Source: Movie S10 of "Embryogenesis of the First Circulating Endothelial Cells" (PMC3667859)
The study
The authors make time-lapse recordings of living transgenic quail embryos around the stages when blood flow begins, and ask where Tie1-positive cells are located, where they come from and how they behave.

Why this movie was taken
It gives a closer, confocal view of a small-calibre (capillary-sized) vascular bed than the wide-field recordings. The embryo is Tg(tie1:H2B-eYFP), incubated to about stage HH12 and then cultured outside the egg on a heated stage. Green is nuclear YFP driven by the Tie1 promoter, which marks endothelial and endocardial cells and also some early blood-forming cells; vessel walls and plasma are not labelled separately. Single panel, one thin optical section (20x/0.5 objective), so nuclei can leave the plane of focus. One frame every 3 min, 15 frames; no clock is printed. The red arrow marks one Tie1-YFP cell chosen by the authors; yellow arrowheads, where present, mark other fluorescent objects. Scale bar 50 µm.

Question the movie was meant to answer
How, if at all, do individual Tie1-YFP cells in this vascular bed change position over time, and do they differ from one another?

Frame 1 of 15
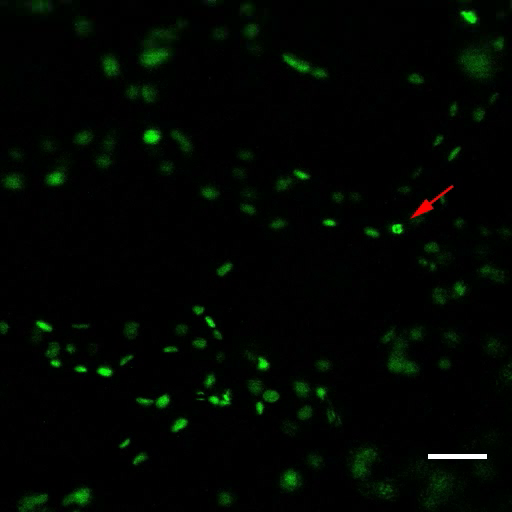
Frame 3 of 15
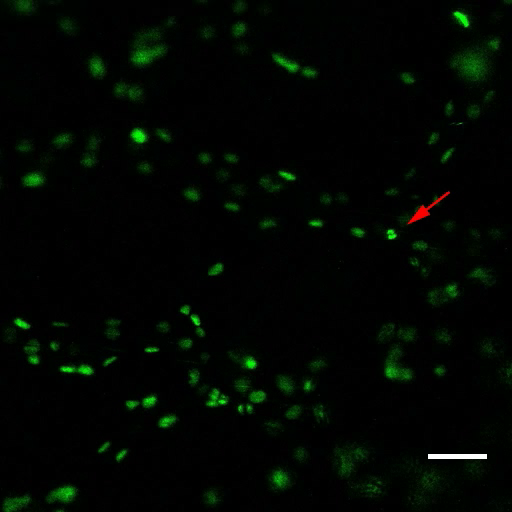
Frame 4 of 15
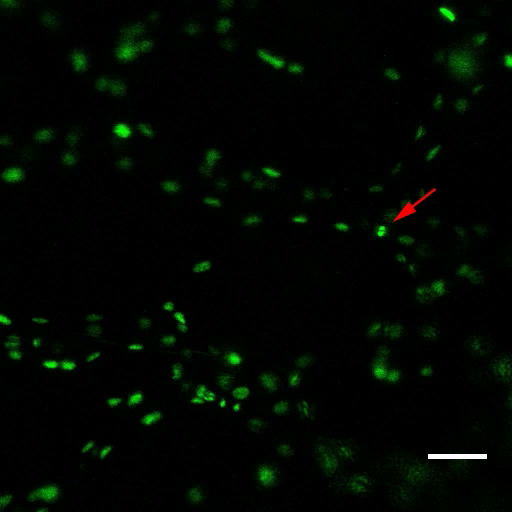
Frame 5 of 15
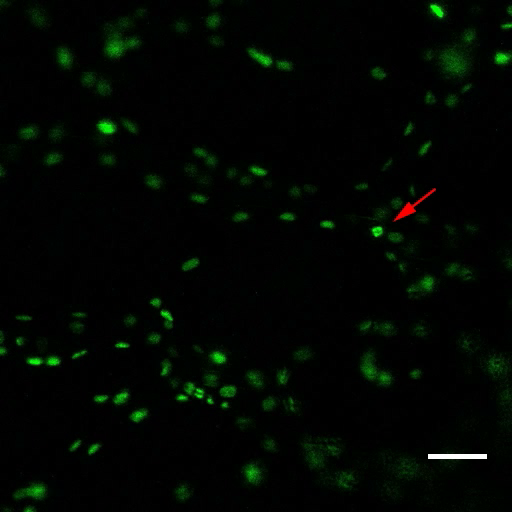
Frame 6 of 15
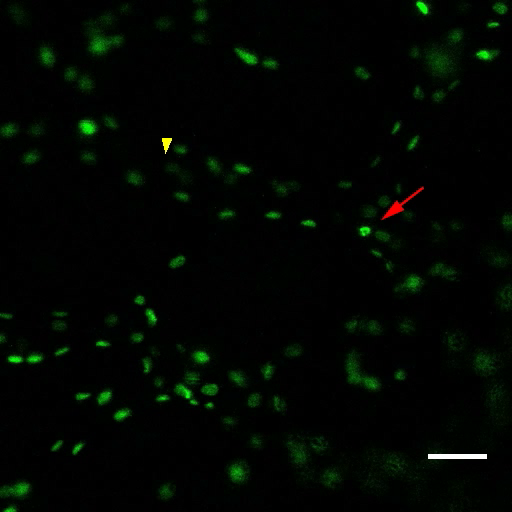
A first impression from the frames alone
Travelling and wall-resident Tie1 cells move in opposite directions along the same strings. Seen: both passing cells go the same way along their strings, at about 4 and 1.2-1.3 µm/min, while string nuclei 2 and 3 and a resident in the upper string slip slowly the other way. Streaks in both main vessels share one slant. Inference: if the scan runs top to bottom, that slant means flow runs with the travellers, so wall cells would be moving upstream and travellers downstream. Established: endothelial migration against flow is known in developing vessels. Seeing both populations in the same capillary just as flow begins would place polarised wall migration very early.

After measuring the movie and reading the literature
Two cells advance; wall cells slip back unevenly
In small vessels of one quail embryo, two loosely held cells travel the way the blood appears to flow, while six of eight wall cells beside them slip back a little, but only one does so steadily and the tissue itself is stretching, so migration against the flow is not shown.

What could not be tested comes first: this movie has no measured flow, stated scan direction, non-vascular tissue marker or polarity marker. Upstream migration of wall cells therefore cannot be shown from it.

What is seen is a contrast between two travelling cells and the eight wall-type nuclei measured beside them, in one embryo. Both travellers go right: the upper-string cell at about 4.2 µm/min, the authors' arrowed cell at 1.1-1.6 µm/min depending on the reference, forward in 14 of 14 steps. Streaks of free cells slant down-right in the left-hand vessels, and the paper says the arrowed cell moves with flow. That part is the paper's own message, except for the second traveller.

Six of the eight residents slip the other way: five of five in the upper string, but only one of three in the arrowed string, where one nucleus is still and one goes slowly forward. So the reader's statement that string nuclei 2 and 3 slip back holds for nucleus 3 only, counting from the left, while the upper string fits it better than the reader claimed. The slip survives median and affine references built without these cells.

Two things weaken it. First, the stage image drifts left, reverses in frames 7-11 and drifts left again, and the field stretches by about 8%. Five of the six slipping nuclei stop when drift reverses, and mean slip follows drift (r 0.42, p 0.067, or 0.54, p 0.025, by reference). Those frames are also out of focus. Only nucleus 89 slips steadily, in 13-14 of 14 steps. Second, the pattern is not general: 9 of 14 nuclei in the lower vessel and 24-31 of 51 elsewhere go left. In Movie S9, wall nuclei ride nearly with the tissue and two followed rolling cells go faster the same way, though flow there is unmeasured.

Stretch alone does not explain everything. Nuclei 89 and 109 start 17 µm apart and end 54 µm apart, and the arrowed-string residents converge by 19 µm. Some nuclei move individually.

The nearest known work, in the same quail line, subtracted tissue motion and found aortic endothelial cells moving against flow, and cells in one network segment moving in opposite directions. Upstream endothelial polarity or migration near flow onset is also known in zebrafish. What remains new is only the pairing of a downstream roller with a backward-slipping resident in one small vessel, best supported by a single nucleus. Best reading: rollers passing over a wall that both deforms and shuffles.

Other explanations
1. Directed upstream migration of wall cells. For: 6 of 8 leftward, 89 steady in 13-14 of 14 steps, 10 of 11 upper-right residents rightward where one streak slants oppositely, known in this line's aortae. Against: only 1 of 8 is steady through the drift reversal, 2 of 8 do not slip, lower vessel 9 of 14, no polarity or flow data, stretch also moves the upper-right nuclei right, S9 shows no opposition. About 17%.
2. Tissue deformation alone. For: 8% x-stretch, velocity correlated with x (r 0.51), mean slip correlated with drift. Against: 89 and 109, 17 µm apart, separate by 37 µm; affine correction does not remove the slip. About 15%.
3. Focus change or track swaps alone. For: slip pauses in the defocused frames 7-11; nuclei touch. Against: slip of N3 and 89 is visible by eye in sharp frames. About 3%.

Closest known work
PMC2939056 (opened), nearest: same Tg(tie1:H2B-eYFP) quail, HH6-12, tissue motion subtracted; aortic ECs move toward the heart against flow, and in lateral network segments nearby EC chains move in opposite directions. Same: line, near stage, mixed and upstream wall motion. Left as new: rollers and residents compared in one small vessel.
PMC7478591 (opened): quail yolk-sac model assuming ECs migrate opposite to flow; in vitro peak about 10 µm/h. Slips here are about 10-40 µm/h.
PMC4401640 (opened): EC Golgi polarity against flow in mouse retina; redirected at flow onset in zebrafish.
PMC6294260 (opened): zebrafish venous ECs migrate upstream once flow starts; none net in dorsal aorta.
PMC3667859 (opened): source, rolling with flow.

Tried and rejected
Single rigid registration: insufficient because of the 8% stretch, so affine, leave-out and neighbour references were added. Quadratic fits made leave-one-out residuals worse (SD x 24.8 against 18 px). My first reading, that only N3, 89 and probably 28 slip, was too narrow: the leave-out test gives 6 of 8, but five of them pause when drift reverses. Automatic linking did not hold the travellers; they were followed by hand. Streak speed not computed (no line time). S9 cannot show blood direction at 28.6 s per frame.

